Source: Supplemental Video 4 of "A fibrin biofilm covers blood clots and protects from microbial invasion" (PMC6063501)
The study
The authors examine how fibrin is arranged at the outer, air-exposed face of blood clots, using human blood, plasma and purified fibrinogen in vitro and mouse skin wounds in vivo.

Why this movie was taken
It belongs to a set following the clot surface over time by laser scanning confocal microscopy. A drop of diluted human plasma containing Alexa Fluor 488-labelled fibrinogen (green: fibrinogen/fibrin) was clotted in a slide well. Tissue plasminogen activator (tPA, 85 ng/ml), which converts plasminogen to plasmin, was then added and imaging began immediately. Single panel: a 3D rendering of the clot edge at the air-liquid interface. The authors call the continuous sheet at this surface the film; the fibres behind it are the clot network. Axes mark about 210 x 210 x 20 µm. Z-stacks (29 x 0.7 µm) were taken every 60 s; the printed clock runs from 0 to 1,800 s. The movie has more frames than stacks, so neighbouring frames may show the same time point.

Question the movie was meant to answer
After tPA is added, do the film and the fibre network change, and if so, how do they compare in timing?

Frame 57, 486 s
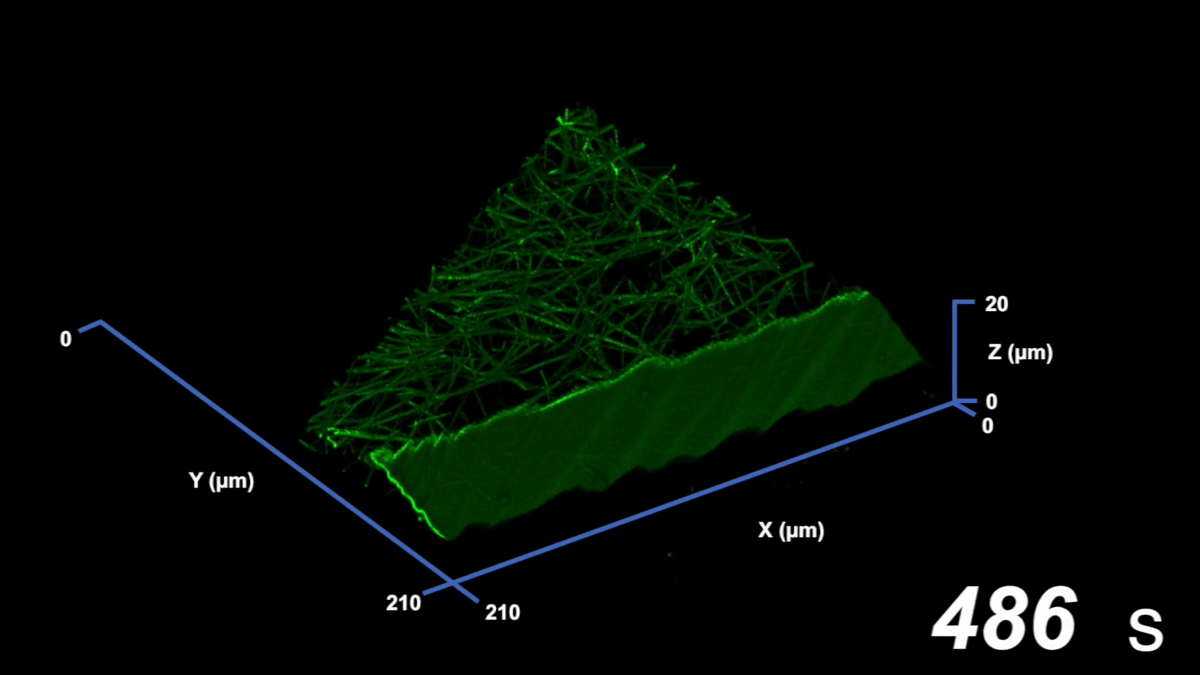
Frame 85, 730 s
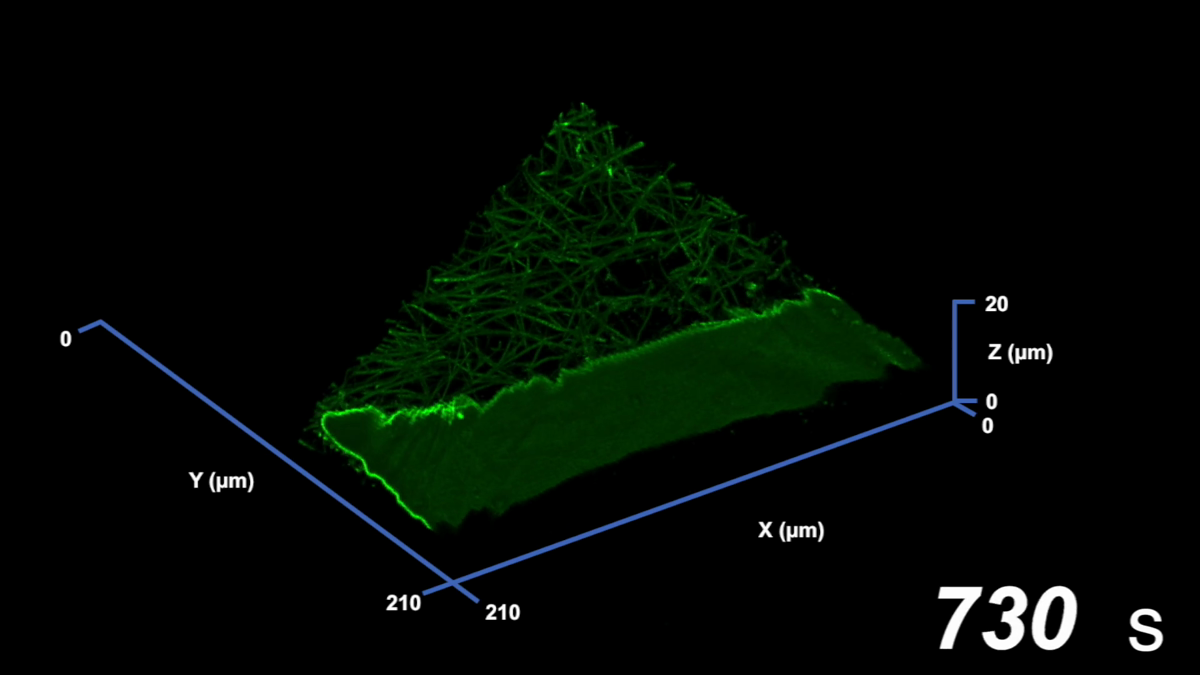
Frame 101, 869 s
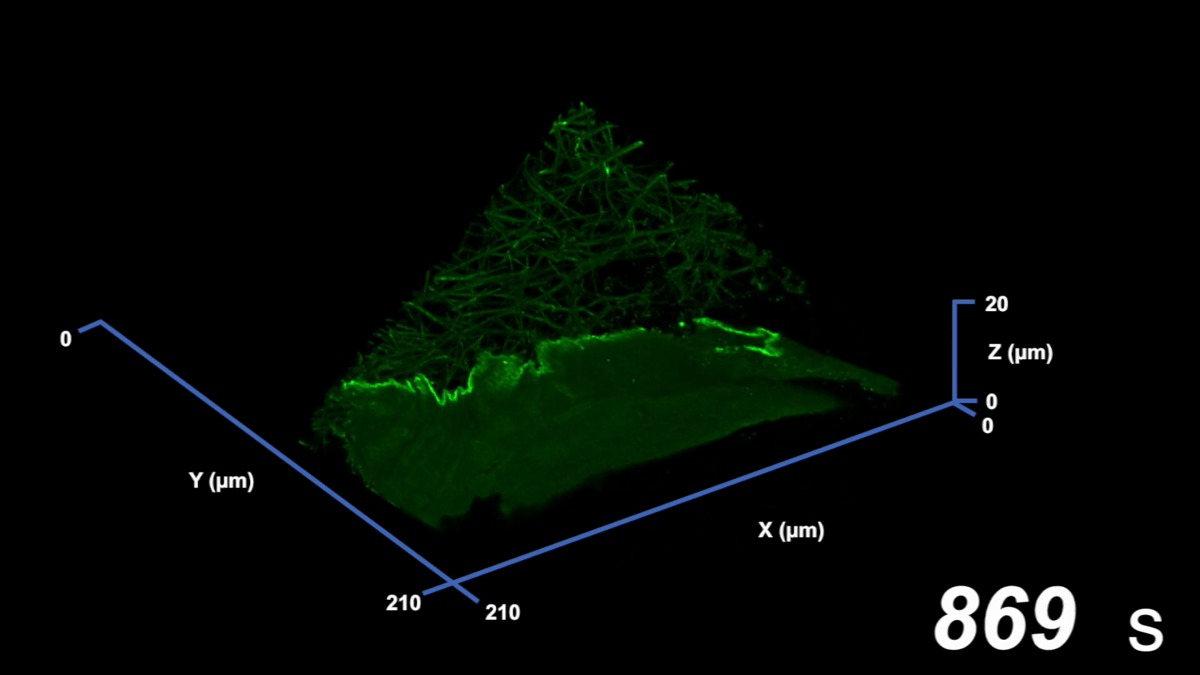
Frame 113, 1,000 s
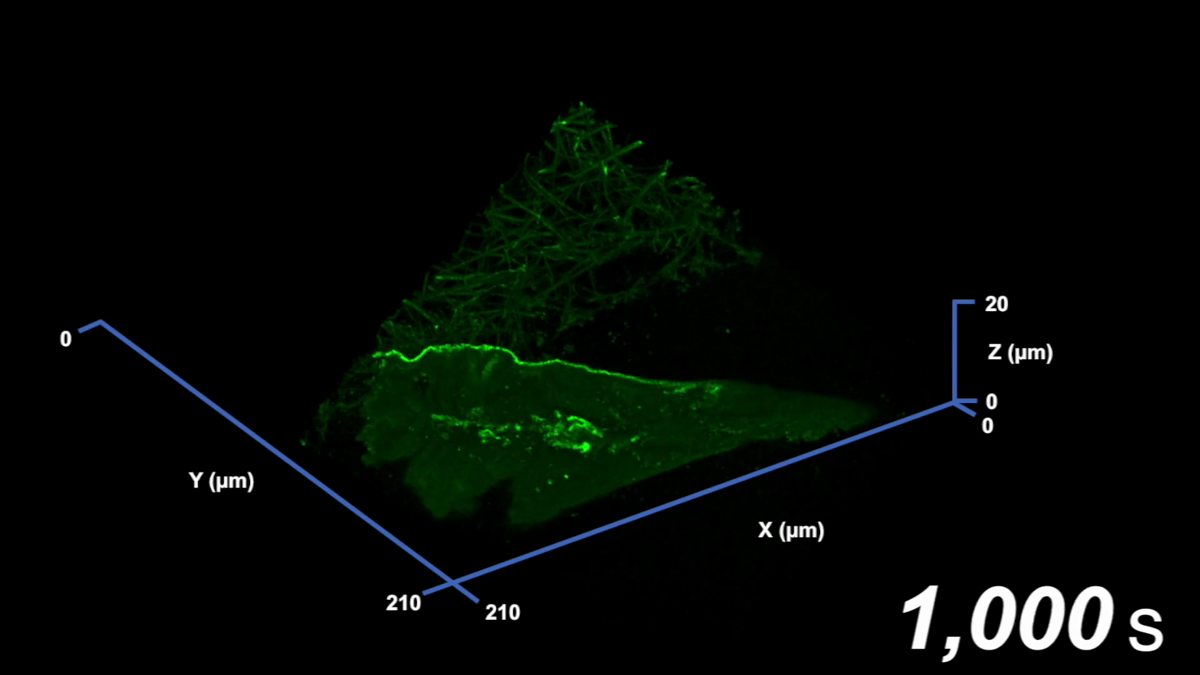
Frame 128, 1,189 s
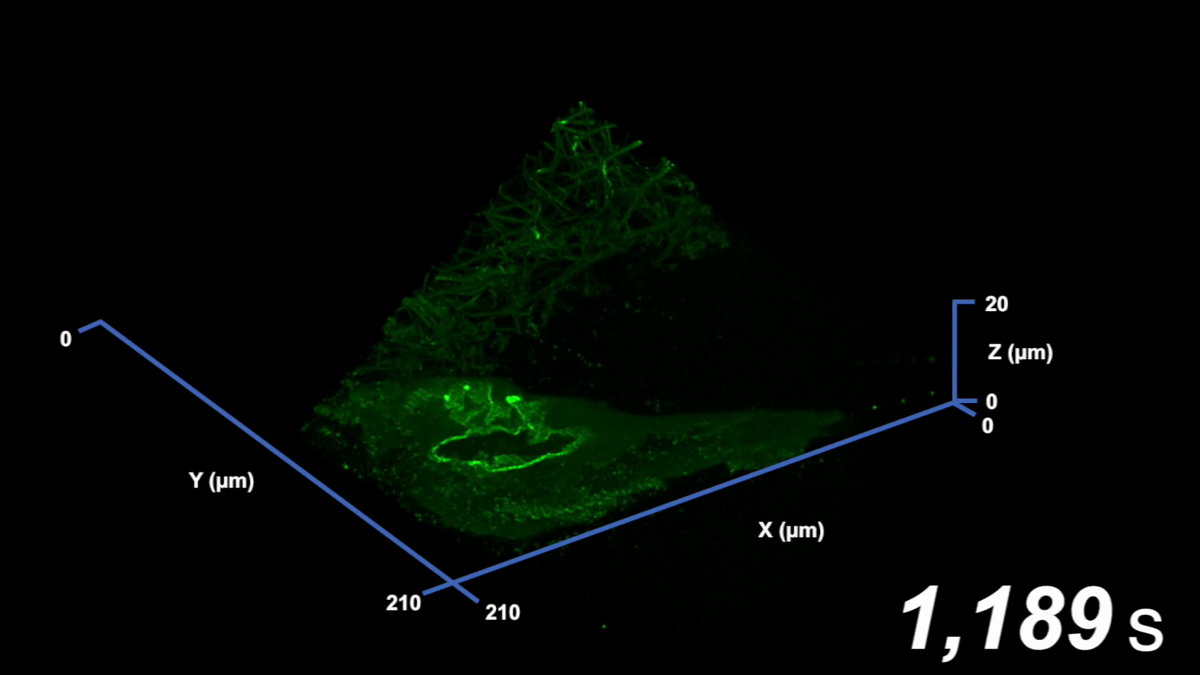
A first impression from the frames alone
The film comes off the clot as a coherent sheet because its fibre attachments are lost before the sheet is. Seen: fibres joined to the film part by about 380-450 s. A fibre-poor gap opens behind the film by 869-950 s and runs along nearly the whole film by 1,200 s, while the film is still a continuous folding sheet without a clear hole until about 1,150 s. Established: plasmin cuts fibrin fibres across. Inference: the weak point under lysis is the film-fibre junction or the thin fibres behind it, so the clot surface could be shed as a flap rather than dissolve in place. That matters for wound sealing and for what kind of debris lysis releases.

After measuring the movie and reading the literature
Clot skin outlasts fibres in one movie
In one of two movies of clots being dissolved, the fibres behind the clot's thin fibrin skin disappeared first and left the skin as a folding flap, but in the other movie the skin went first, and neither shows that the skin's attachments were the first thing to fail.

A clot exposed to air carries a thin fibrin sheet joined to the mesh beneath. The first reader proposed that under tPA this sheet comes off whole because its attachments fail first. No test here shows that, and the tests that would settle it (a control with liquid but no tPA, raw deeper stacks, more clots) cannot be run from these files.

What is seen. In this plasma clot the mesh behind the film disappears and the film remains as a folded flap. At stack 33 the film keeps 83-90% of its projected area and the rest of the fibrin 30-44%. A wide gap appears on the right at stack 26, in the middle at 29-31 and on the left at about 34-36. Bright loops at frames 117-121 are not holes: they hold film-level signal.

This is one clot of two. In the purified-fibrin movie a hole also opens against the film, and a film remnant later stands alone, but the film vanishes first, 5% against 34% at frame 81. So 'fibres before film' is not general.

What speaks against weak attachments. Fibres meeting the film do not fall in number on the left or middle through stack 19; on the right there is a brief dip, and fibres farther back are lost earlier. The film's right margin is already ragged at stacks 18-19, before the wide gap. On the left the film sweeps inward over nearly still fibres and keeps contact. What speaks for them: the zone just behind the film dims faster than deep mesh, and at the strictest threshold a small right-hand break dates to stack 15. Both are open to confounding by the moving film and by sparse zones that exist without lysis.

My best account, an inference, is an ordinary lysis front, known for tPA at clot edges, with the unsupported film sagging inward. A mechanical effect of the added liquid is not excluded.

Timing is safe only as order: the printed clock runs at three speeds over evenly repeated stacks.

The paper states that films and fibres lysed at about the same rate, yet its Fig 3B at 1,200 s prints the separated flap. What remains new is small: the order measured in one plasma clot, and its reversal in one purified clot.

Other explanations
1. Film-fibre attachments or thin fibres behind the film fail first (first reader), 17%. For: faster near-film dimming left and right; early small break on the right at strict threshold; Video 5's first hole lies against the film. Against: left and middle crossing counts flat through stack 19; on the right the farther fibres are lost earlier than the near ones; contact kept on the left.
2. Mechanical movement after adding 5 ul liquid, drop spreading or evaporation, 13%. For: film edge moves from the first stacks; no vehicle control. Against: fibres themselves disappear; Video 1 film is stable, though nothing was added late there.
3. A sparse zone behind the film present before lysis, made visible by dimming, 7%. For: fibre-poor strips without tPA in Supplemental Fig 4A-C, strongest in alpha220; near-film signal starts lower than deep. Against: gap widens across most of the field.
4. Rendering limits, 3% as a full explanation; they probably make the bright loops. Bleaching dims but opens no gap.

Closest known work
Nearest: PMC6063501 (opened, source): Fig 3B already prints the separated flap; differs in that the text says equal rates and does not describe separation or order.
PMC5547096 (opened, passages): tPA at a clot edge gives a lysis front, by confocal and model; same kind of network loss, no surface film.
PMC5467299 (opened, passages): review; outside-to-inside fronts, thin fibres expected to lyse faster, tension lost on lysis; no surface film in passages read.
PMC10830469 (opened, passages): internal lysis by pore expansion; no film separation in passages read.
PMC10503960 (opened, passages): fibrin films on implants degrade over days according to thickness; no separation in passages read.
PMC5501595, PMC4340865 (not opened, abstract openings): fibrinolytic fronts; single-fibre transection.
Left as new: only the measured order in one clot, and its reversal in the purified clot.

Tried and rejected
Early loss of attached fibres: near-film crossings flat on left and middle; a first fixed-threshold count was small and noisy. My own first dating of the right gap to stack 26 alone was too firm: breaks over 8 px date to 15, 23 or 26 by threshold. Frame 117-121 loop as a hole: rejected, film-level signal inside. Repeated or spliced frames: 4 per stack, no jump, uneven clock. Saturation: almost no pixels at 250 or above. Bleaching or dimming: fibre reference 68 to 33 over 34 stacks, so brightness alone was not used for order. Drawn axes do not match the box footprint, so no micrometre distances. Edge tracing after about stack 27 is unreliable, and the smooth-area film measure keeps a false residue at the lowest threshold late on.

